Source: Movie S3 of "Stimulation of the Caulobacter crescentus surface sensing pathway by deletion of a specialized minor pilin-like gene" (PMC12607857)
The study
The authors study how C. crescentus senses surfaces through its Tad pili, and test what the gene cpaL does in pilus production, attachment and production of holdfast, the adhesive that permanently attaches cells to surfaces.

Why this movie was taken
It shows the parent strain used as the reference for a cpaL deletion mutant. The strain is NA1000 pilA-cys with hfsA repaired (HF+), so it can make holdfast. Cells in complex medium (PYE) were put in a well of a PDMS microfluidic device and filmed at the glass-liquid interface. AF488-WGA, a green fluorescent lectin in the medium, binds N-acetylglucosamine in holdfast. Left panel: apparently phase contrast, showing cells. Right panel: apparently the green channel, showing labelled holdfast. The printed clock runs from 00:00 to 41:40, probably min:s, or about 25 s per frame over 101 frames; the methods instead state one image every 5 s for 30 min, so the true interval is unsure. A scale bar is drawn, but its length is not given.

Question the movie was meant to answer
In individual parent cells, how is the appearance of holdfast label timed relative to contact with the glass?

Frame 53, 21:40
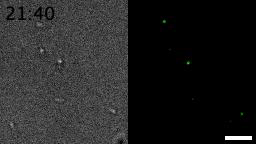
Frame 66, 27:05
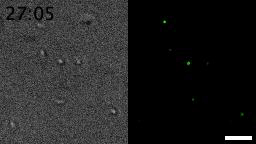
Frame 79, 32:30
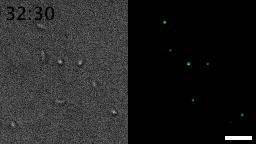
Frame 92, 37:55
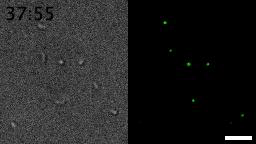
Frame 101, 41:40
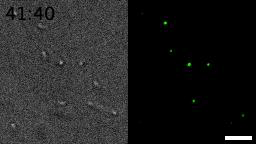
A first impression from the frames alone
A landed cell holds one site for about 14 min without detectable holdfast. The frames show an unlabelled body appearing at an empty site at 27:30. It is found there in nearly every later view, turning in place, and is still there after a drifting body passes close by at 40:25. From other work, contact sensed through pili or the flagellar motor is expected to trigger holdfast within seconds to minutes. Inference: pili or a flagellar pole may tether this cell without starting secretion, it may lack a working sensor or synthesis complex, or its deposit may be hidden or too small. It separates stable residence from adhesive production within the parent strain.

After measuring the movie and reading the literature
A landed cell stays put without visible glue
One of five bacteria that settled on the glass during the movie held its place for about a third of the film while no labelled adhesive appeared, although three others showed label in the first frame they were seen; the movie cannot tell absent adhesive from adhesive too faint to display.

The limits come first. The movie cannot show that holdfast is absent, because its green panel has a black floor and heavy compression. It cannot show what holds the cell, because pili and flagella are unlabelled, nor how firmly, because nothing flows. The one other holdfast movie did not repeat the finding: 0 of 3 delta-cpaL landers stayed dark.

What is seen is clear. Five cells settle during filming. Three carry a green focus in the first frame in which their bodies are seen, and the foci then brighten. A fourth, followed here, arrives at frame 67 and stays to the end. It moves and turns for about nine frames, then keeps one place within about 0.7 pixel and one axis. Its green window sums to zero in 34 of 35 frames, with a trace in frame 99. The fifth is also dark but is followed for only eight frames. Identity of the fourth is firm only from frame 75, since the body almost vanishes at 74. The 14 minutes rests on the printed clock; at the 5 s interval stated in Methods it is under 3 minutes and much less unusual.

The meaning is less clear. A long-term resident at lower left has a weak focus that reads zero in 57 of 101 frames, so a small holdfast can be missed. Very weak holdfasts are published at about 10% (PMC3689610). On the other side, this cell averages 0.1 grey level against 1.9 for that dim resident, so any holdfast would be very weak. Absence is also ordinary: about 55% of parent cells on pads have detectable holdfast. Delay is a third choice, since two mutant landers stayed dark for 13 and 14 frames and then lit up. Position scatter does not help, because some labelled cells scatter as much.

The source paper plots 119 contact-to-label times and states no rule for cells that never label. Its Fig. S4 shows washed, attached parent cells without obvious label. Figs 3, 5, 7 and S5 score attachment and holdfast in separate assays. Pilus-held cells without holdfast are known, 30% lasting beyond 2 minutes in flow (PMC6581867).

I conclude that this is one more example, in one cell, of known variation. What is left is a caution, by inference: times measured only on cells that label cannot count those that do not. Raw high-gain data, then flow, would separate a hidden small holdfast from none.

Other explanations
1. Successive visitors: rejected for frames 75-101 (found in every frame 76-101, one axis); possible only across frame 74; about 10%.
2. Label hidden by depth or pole orientation: about 5%. A bright green body drifts past in frame 99 (146 at one site), so moderate depth probably would not hide a normal holdfast.
3. Pilus or flagellar tether without secretion: about 25%, inside the 40%. Cells that cannot make holdfast are held by pili, but only 30% beyond 2 min at 0.75 mm/s flow (PMC6581867); no figure for still medium was found. Not testable here.
4. Dead, damaged or non-specifically stuck cell: about 15%, inside the 40%. Holdfast-negative parent cells are seen on washed glass in Fig. S4.
5. Slow response with label after the movie ends: about 20%, overlapping 3 and the weak-holdfast case. The parent violin ends near 2^8 s including smoothing, short of 14 min; but at a true 5 s interval, 170 s lies in its upper tail and the cell would be merely slow.

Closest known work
Nearest: PMC3689610 (opened in passages). Same: clonal Caulobacter attaching to glass, about 10% of holdfasts under one tenth of usual lectin signal. Differs: populations at fixed ages, not one cell followed from landing. What is left as new is only the single-cell time course beside promptly labelled neighbours.
PMC6581867 (opened in passages). Same: single cells held on glass without holdfast through pili. Differs: a strain unable to make holdfast, under flow, with stays counted in minutes.
PMC3900383 (opened in passages). Same: some wild-type cells lack visible holdfast (about 80% positive in PYE), tuned by HfiA. Differs: snapshots without contact timing.
PMC7885107, PMC11481889 (search results only; not opened): regulation of holdfast production.

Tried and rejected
Late weak focus after frame 89: values are flat patches at the window edge, rejected. Repeated or spliced frames: none, differences 8.3-8.7 throughout. Visitor replacement: rejected after frame 75 only. Late loss of green sensitivity: rejected, neighbours brightened over the same frames. Position scatter as a sign of holdfast: uninformative, labelled C2 and C5 scatter as much in one axis. Repeat in S4: came out against, 0 of 3 stayed dark; the whole-field search also gave unlabelled sites at y=66 x=76 and y=127 x=5, which lie beside the dark debris and were not counted as landers. True interval and signal below the display floor: could not be settled.

